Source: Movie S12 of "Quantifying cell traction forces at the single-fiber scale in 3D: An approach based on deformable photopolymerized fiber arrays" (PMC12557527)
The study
The authors print layers of suspended, fibronectin-coated hydrogel fibers by two-photon polymerization, image how cells bend them, and compute 3D forces from the bending with a mechanical model. Forces along the fiber axis are not measured.

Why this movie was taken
It is one of a set with fibers of different stiffness and spacing. Here a human umbilical vein endothelial cell (HUVEC, Lifeact-GFP, which labels actin; shown in teal) is on two orthogonal fiber layers, high-stiffness condition (exposure 800 µs, 17.6 nN/µm), fibers 80 µm long, 10 µm lateral spacing. Left half: fibers coloured by deflection (0 to 5.25 µm). Right half: fibers coloured by computed force density (0 to 6 nN/µm). Each half has a small maximum projection in the outer corner, a large top view and a side view below. Bottom: contractility (sum of forces, nN) against time. Total duration 17 h; the frame interval and microscope are not given in the caption.

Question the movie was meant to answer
Where and by how much does a HUVEC deflect stiff fibers, what forces does this correspond to, and does its contractility change over time?

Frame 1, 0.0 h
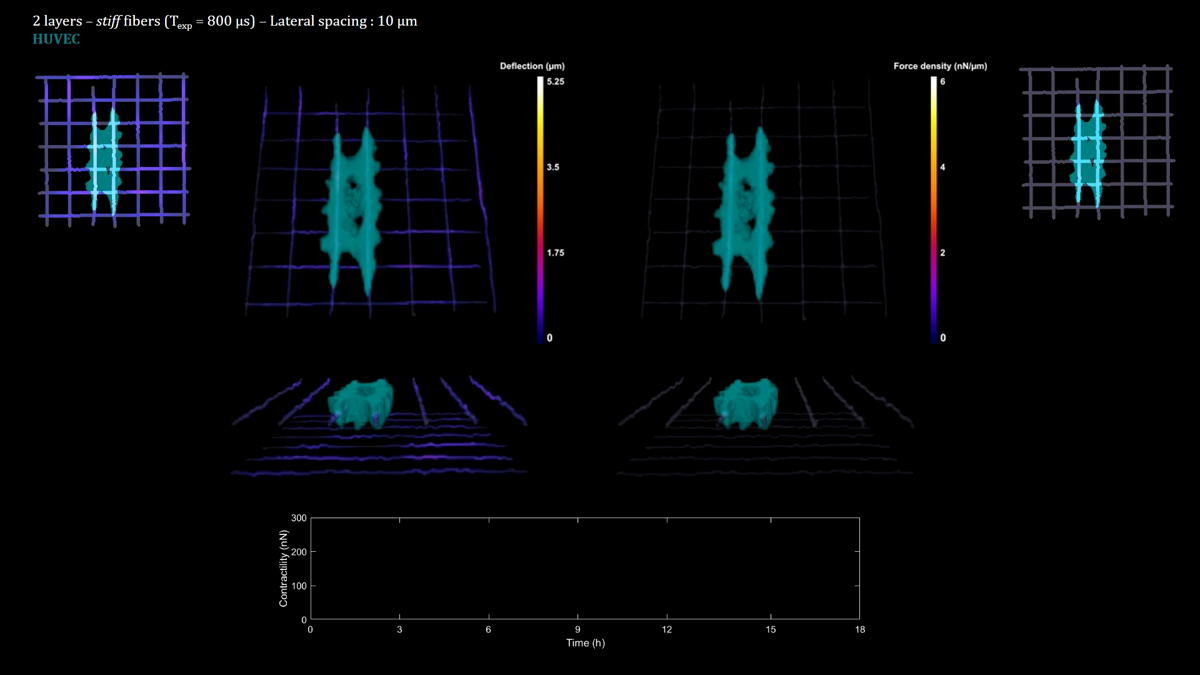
This endothelial cell is hanging in a grid of fibronectin-coated fibers, where it can attach only at discrete lines. HUVECs typically bind fibronectin through integrins, which link the fibers to actin. Myosin II pulls on that actin, and adhesions pass the tension outward. Each fiber acts as a spring whose bending reports the pull across it. The experiment asks how far this cell can bend stiff fibers and whether its contractility holds, rises or falls over 17 h.

The cell is already spread and polarized along two neighbouring parallel fibers. Lifeact-GFP shows its actin running along both for roughly 45 µm, with two tapered arms at each end and a body bridging the gap. The end margins between the arms curve inward, as expected of an edge under tension between adhesions. Short side protrusions probably probe the crossing fibers, and the side view shows a thick cell engulfing its supports rather than lying flat on them.

Visible fibers show little deflection and almost no computed force, though actin hides many gripped segments. The two held fibers look slightly closer together than their neighbours, possibly an early inward pull. The contractility trace is still empty. Pulling along the fibers would go unmeasured, so low force here does not mean a relaxed cell.

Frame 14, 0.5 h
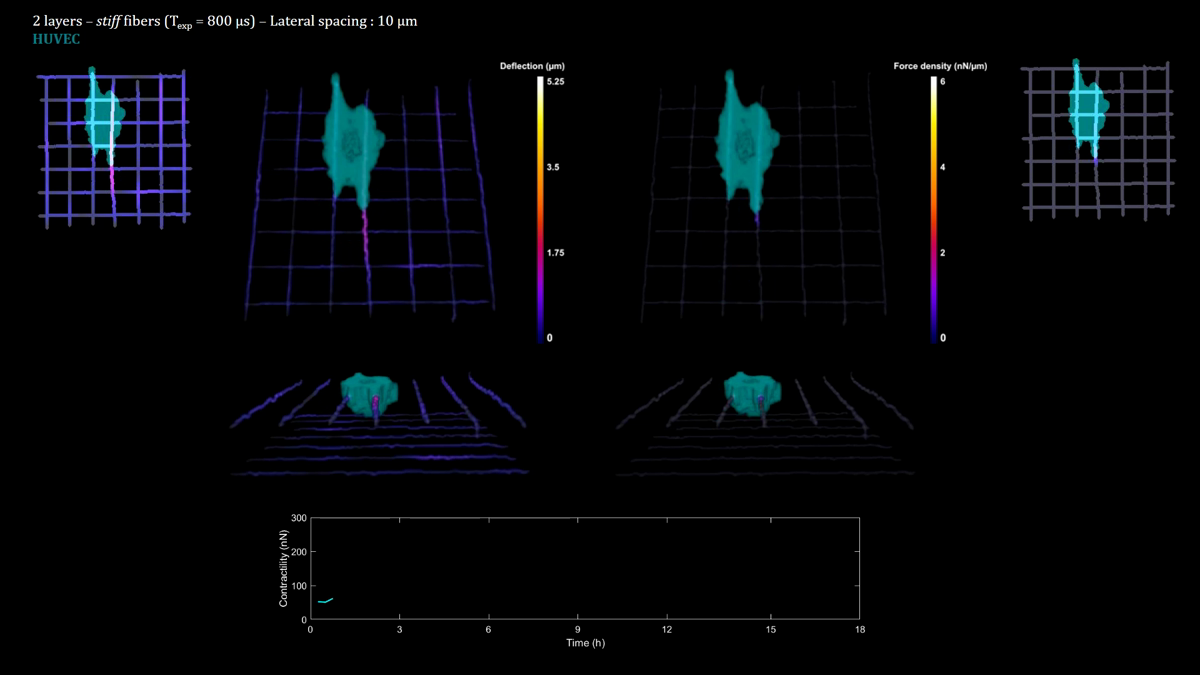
The endothelial cell is migrating along its two fibers as a unit, using them as rails. It first withdrew its leading-side arm from one fiber while both rear arms held. Then its body and rear shifted roughly 20 µm toward one end of the grid, a single arm on the other fiber reaching past the last crossing fiber. The rear arms have shortened and the body is more compact, its gaps filled in. Probably actin polymerization drives the front while myosin II and adhesion release bring up the rear.

The vacated stretch beyond the rear arm is now visibly bent, by a little over 1 µm and toward its partner fiber, supporting the suspected inward pull. Force concentrates near the arm's tip, at no more than about 1 nN/µm, while the bend extends farther, because an elastic beam carries deflection beyond the loaded spot.

The first plotted contractility is already about 50 nN, yet at the start no fiber carried more than about 0.5 nN/µm, even beneath the actin. Weak pull summed along roughly 100 µm of contact accounts for that total, so the low force seen earlier was a real, spread-out load rather than a strong one hidden by the cell. The rise to about 60 nN is too small to call a trend.

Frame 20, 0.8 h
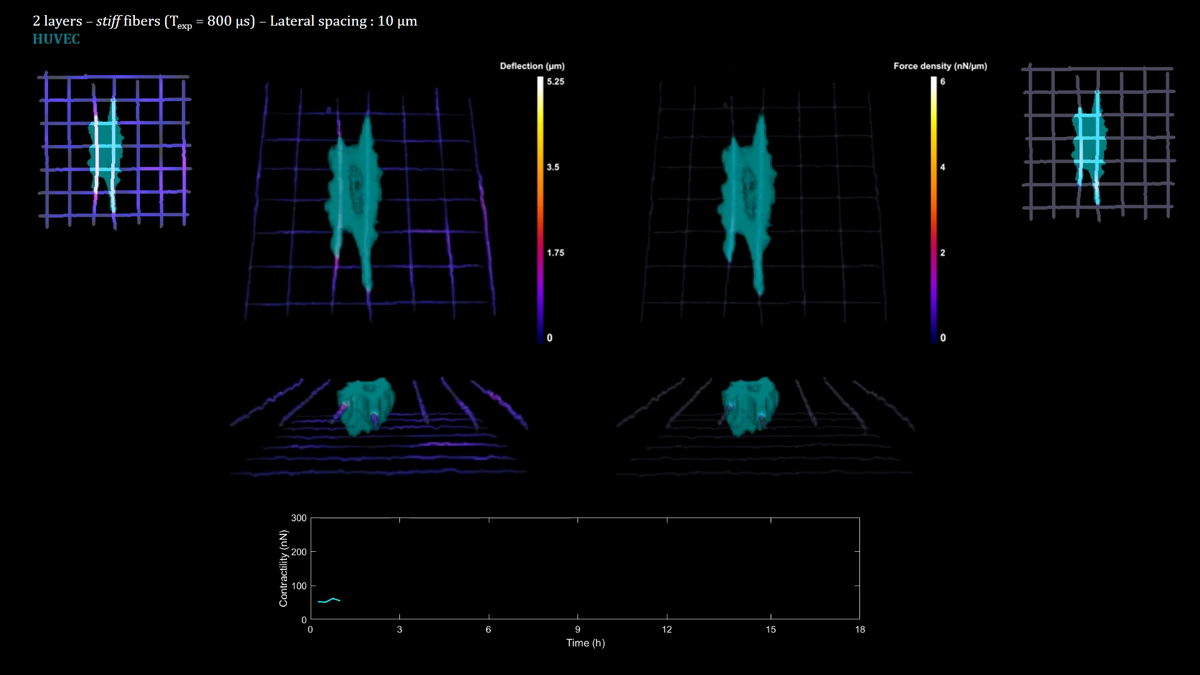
The endothelial cell has reversed direction along the same two fibers, so the earlier front now behaves as the rear. It withdrew its long single arm by about 20 µm, while the arms at the opposite end advanced by nearly as much. The nucleus, probably the oval actin-poor patch, followed by roughly 15 µm. Calling that shift migration was fair, but its front and rear were not fixed. Probably Rac-driven actin assembly switched ends and myosin II retracted the old front; other cells confined to one-dimensional lanes also reverse spontaneously (PMC11062138).

The contractility plot stays near 55 nN, but the force beneath the arms on both rails has risen slightly, to about 1 nN/µm, so a single reversal cannot show whether sideways pull depends on travel direction. The traction that moves the cell lies mostly along the fibers, where it is not measured. The new arm has covered the stretch that was bent. Slight bending, with little force, now shows at the tips on the other fiber. An outer fiber the cell does not touch also reads as deflected, without computed force, so that bend is probably not this cell's pull.

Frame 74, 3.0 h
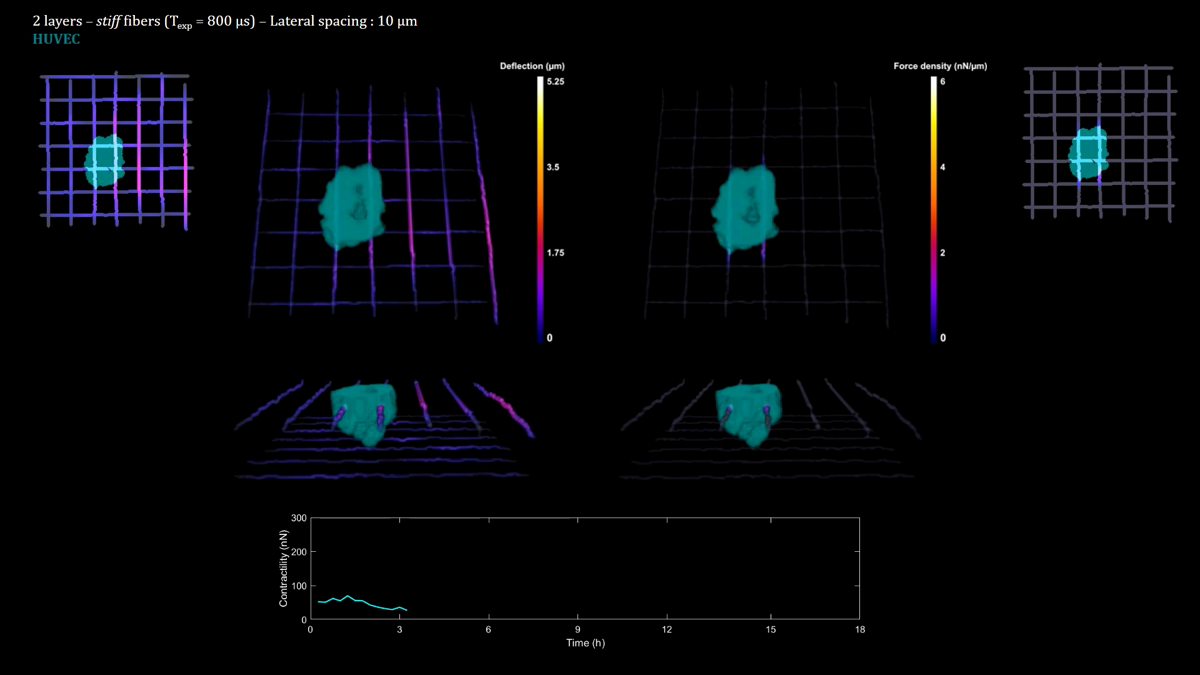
The endothelial cell has given up its spread, two-armed shape and most of its measured sideways pull. It first stretched further, sending a long arm back out at the end it had just abandoned and spanning about 60 µm. The two ends then traded places: one drew in by about 10 µm, then pushed back out in the same 15-minute step in which the opposite long arm withdrew by nearly 20 µm. That end then drew in as well, leaving a compact body about 25 µm long and deeper in side view, which put out one more brief arm near 2.0 h. It still bridges the same two fibers. The earlier reversal now looks less like sustained travel than alternating extension and retraction.

Contractility peaked near 70 nN around full extension, then fell to about 30 nN as the arms disappeared. Probably fewer engaged integrins and actin bundles now transmit myosin tension; lower myosin activity is also possible. Rounding before division is another candidate, but the persistent actin-poor patch does not settle it.

Weak force, just under 1 nN/µm, remains at the cell margin. Untouched fibers now read as more bent than these, without computed force, so deflection alone is a poor measure of pull.

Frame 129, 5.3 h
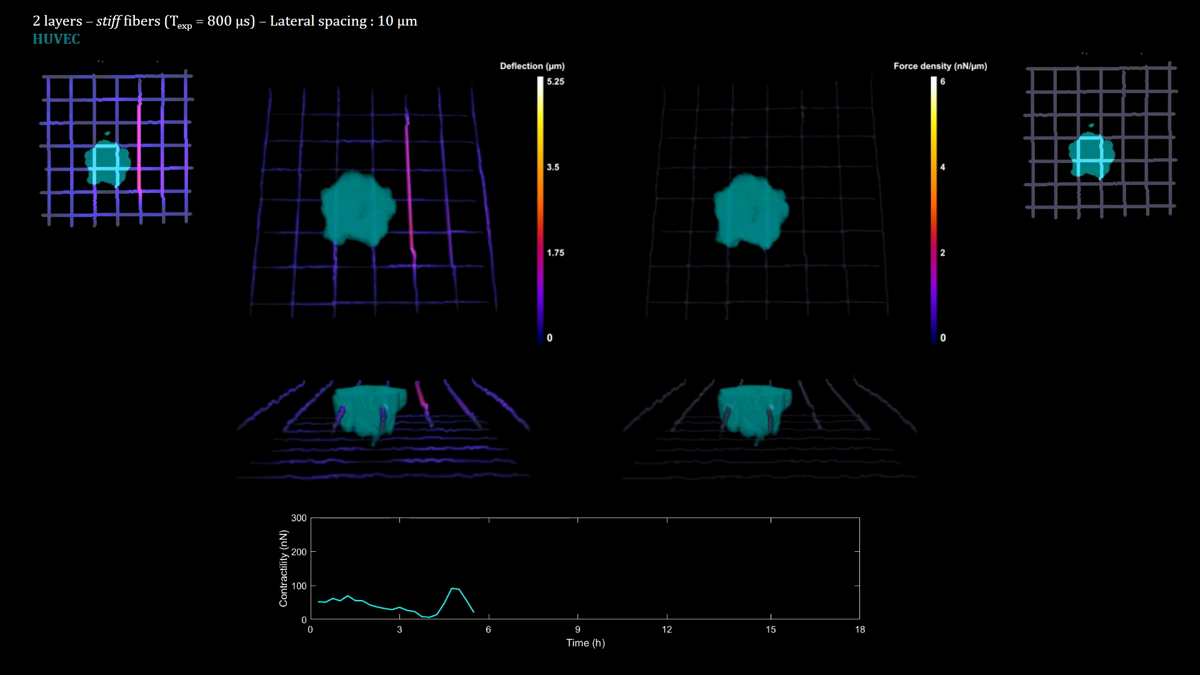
The endothelial cell has gone through a full cycle of release, re-spreading and collapse, and its sideways pull followed. While it stayed compact, contractility sank to under 10 nN. Within one 15-minute step it then sent arms along one upper fiber, spanning roughly 60 µm, and reached down and sideways to grip a lower crossing fiber, which bent. One step later it had let go of the crossing fiber and shortened to about 40 µm along its two upper fibers, bowing them inward by about 2 µm. The computed force grew stronger as it did so, so the second layer was not needed to sustain the pull. The contractility plot peaks near 90 nN, but it starts to climb while the cell is still compact and its fibers are almost unloaded. The plot evidently blends neighbouring recording steps, which makes the force map the better guide to each moment.

Now the cell is a single rounded body about 20 µm across. The held fibers have sprung back and contractility is near 20 nN. This argues for repeated assembly and release of integrin-actin links rather than lasting loss of contractile ability; pulsed RhoA-myosin activity is possible. Re-spreading without visible division also weakens mitotic rounding as an explanation. The neighbouring fiber stays bent without computed force throughout.

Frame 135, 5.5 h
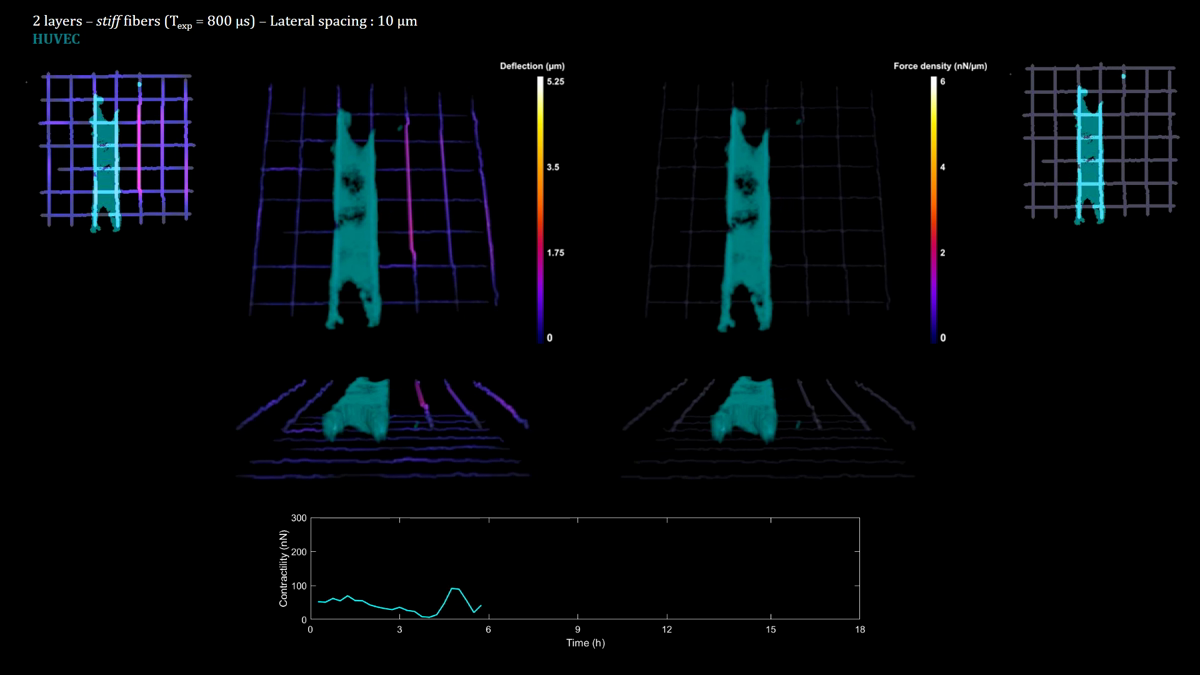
The endothelial cell has re-spread along the same two upper fibers, its length tripling from about 20 to about 60 µm within roughly 15 minutes. Both ends advanced by about 20 µm, so this is bipolar spreading rather than directed migration. Probably actin polymerization drove the arms out along fibronectin while membrane and cytoplasm from the rounded body supplied them. The margins between the paired arms curve inward again, consistent with tension between adhesions.

Sideways pull has not recovered with shape. The held fibers look nearly straight, and the force map shows no more than about 0.5 nN/µm on them, even beneath the actin. The plotted contractility doubles to about 40 nN, but it blends neighbouring recording steps, so this says little about the present moment. Perhaps new integrin adhesions and actin bundles have yet to mature, though pull along the fibers remains unmeasured.

Lifeact now shows two actin-poor areas, a rounded patch and a transverse band. The band could be thin cytoplasm, a gap or a second nucleus. Rounding, then rapid two-ended spreading, makes division worth reconsidering, but the body remains continuous and no cleavage is resolved.

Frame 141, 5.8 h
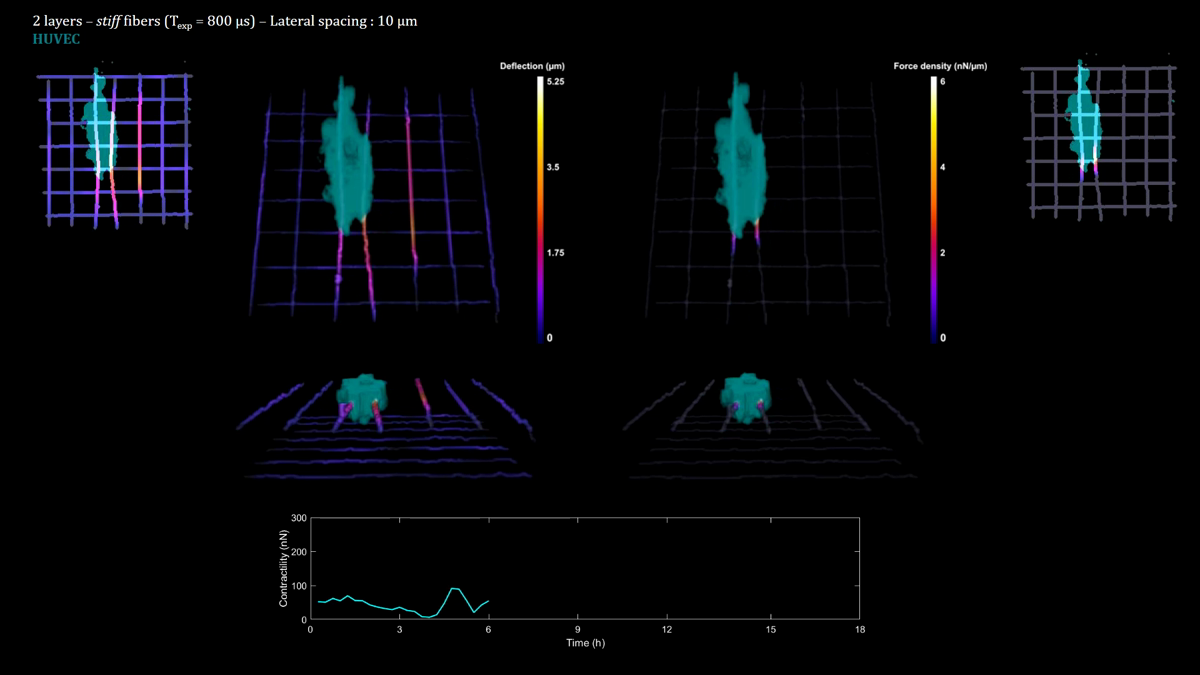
The endothelial cell has broken its symmetric spread and contracted toward one end of its fibers. Both arms at one end withdrew by about 25 µm, while at the other end one arm advanced roughly 10 µm and its partner shortened slightly. The body is now shorter and bulges beyond both fibers. Probably myosin II pulled in the rear faster than actin assembly extended the front.

Shortening came with a strong rise in sideways pull. The two fibers pinch together, bent by up to about 2.5 µm, and computed force reaches at least 2.5 nN/µm where one emerges at the retracted margin, less on the other. In the force map the total rises roughly tenfold within this step; the contractility plot, which blends neighbouring steps, shows only a rise from about 40 to 55 nN. Integrin links evidently still hold near the rear, and the load is concentrated there. As in the shortening near 4.8 h, the cell seems to pull hardest when it contracts against adhesions that still hold.

The transverse actin-poor band has disappeared, leaving a faint patch, so a thin region or gap now fits better than a second nucleus. No division is visible.

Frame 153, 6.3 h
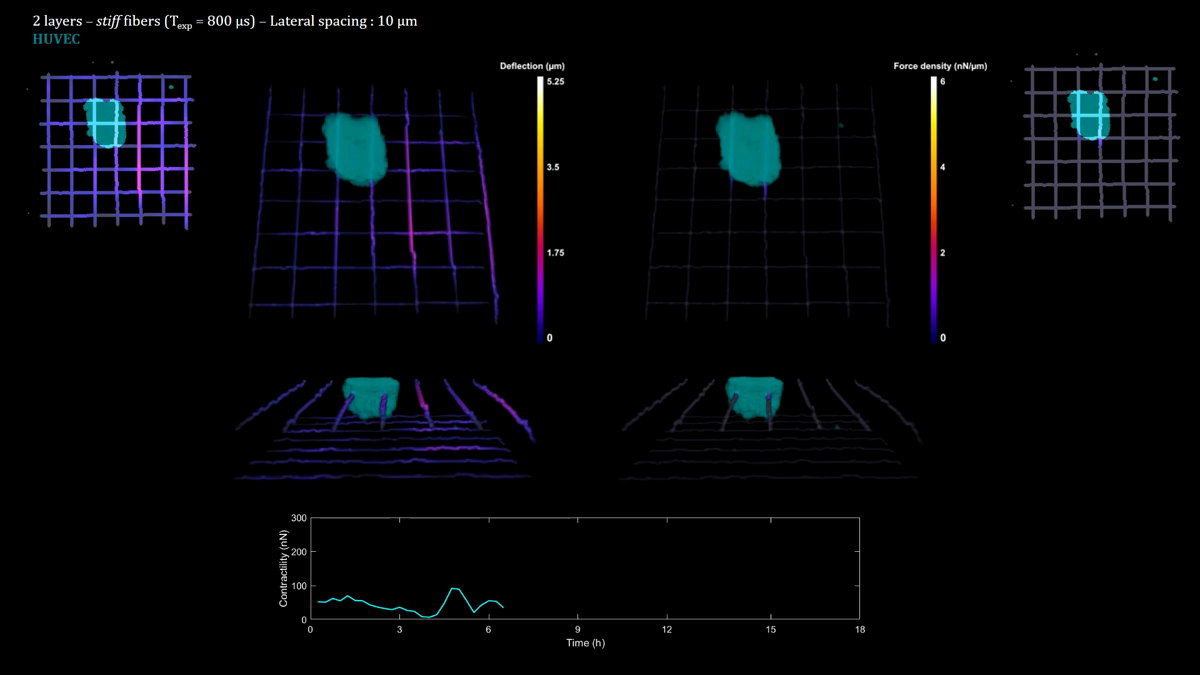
The endothelial cell has collapsed again into a single compact body, its ends letting go one after the other. The loaded rear slipped first, retreating about 12 µm, and the fibers there straightened, so the adhesions behind the recent pinch held only briefly. The front arm and side lobe went later, leaving a smooth body about 20 µm long that still bridges both fibers. Probably myosin tension outlasted the rear adhesions, then the front arm's actin was withdrawn.

Sideways pull went with the rear. Computed force along both fibers, beneath the actin as well, fell to a small fraction as the rear slipped, while the front arm and side lobe were still extended. The contractility plot, which blends neighbouring steps, stays near 55 nN at that point and reaches 35–40 nN only later. The hotspot at the rear margin thus marked the main sideways anchor, and the front arm carried little load across the fibers; any pull along them is unmeasured.

This repeats the earlier release cycle. The actin-poor patch is no longer distinct. Rounding before division remains possible, though no cleavage is visible.

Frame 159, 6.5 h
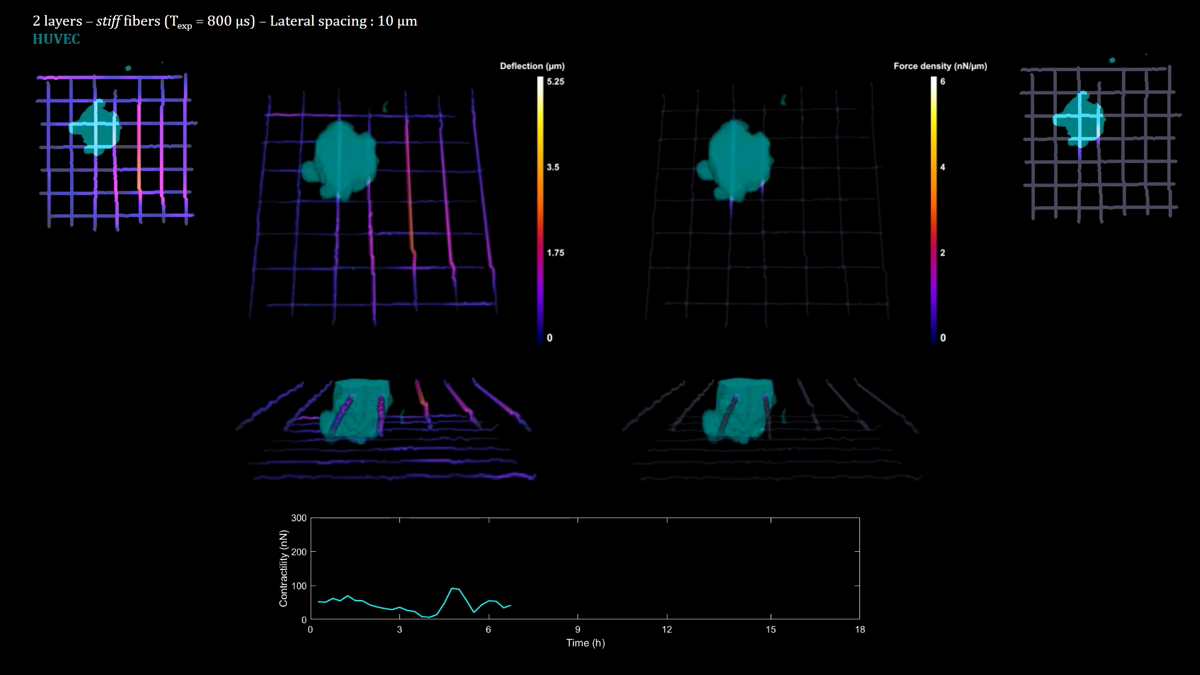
The endothelial cell has broken its smooth, compact outline and is pushing out again, this time downward and sideways rather than along its two fibers. In about 15 minutes the body has become deeper, reaching the level of the lower crossing fibers. Two blunt lobes have emerged on one flank, the larger extending roughly 5 µm along a crossing fiber. Probably this cell is probing for new fibronectin contacts by local actin assembly, as in the earlier re-spreading. The rounded lobes could instead be blebs, pushed out by myosin-driven pressure where the cortex is weak.

The new reach carries little visible load: the crossing fiber shows almost no computed force where it leaves the lobe. Weak force, about 1 nN/µm, still sits where the two upper fibers exit the body, so these probably remain the main anchors. Contractility edged from about 35 to just over 40 nN, too little to call recovery. No cleavage is visible. Untouched fibers bend further without computed force, again pointing to a cause other than this cell.

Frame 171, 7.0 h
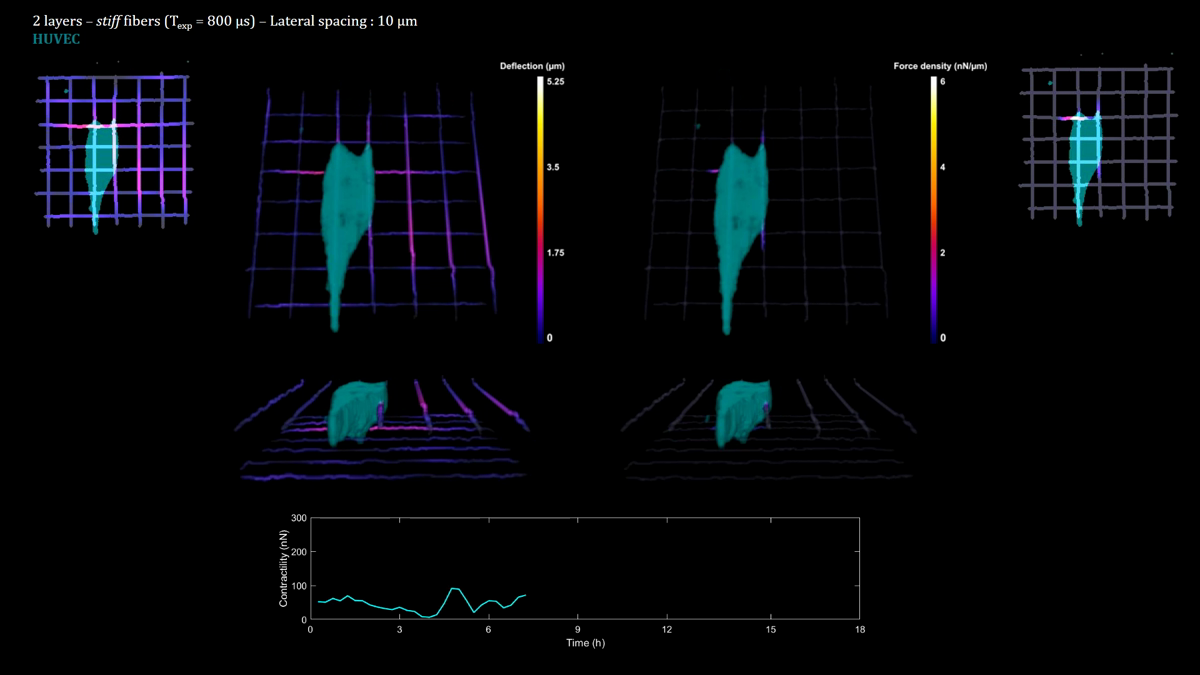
The endothelial cell has gone from probing in several directions to a polarized shape. It first spread about 60 µm along its upper fibers, while a flank lobe became a slender arm on a crossing fiber, making active probing likelier than a bleb there. An apparently separate actin segment on one rail is now part of a continuous arm, so a link too thin to detect probably joined it, and no division is evident. The side arm and trailing arms then withdrew as the body moved roughly 15 µm along the fibers, probably after one front won over the others.

The contractility plot rises from about 40 to just over 70 nN. In the force map most of the gain comes in the last step, as the cell polarizes, rather than during spreading, when all fibers read below about 1 nN/µm. The strongest force now lies on the crossing fiber at the cell's rear, reaching about 2 nN/µm at the margin and apparently near the top of the scale over a short stretch beneath the cell. That fiber has become a loaded rear anchor. Being perpendicular to the rails, it can report pull along the travel axis that the rails cannot.

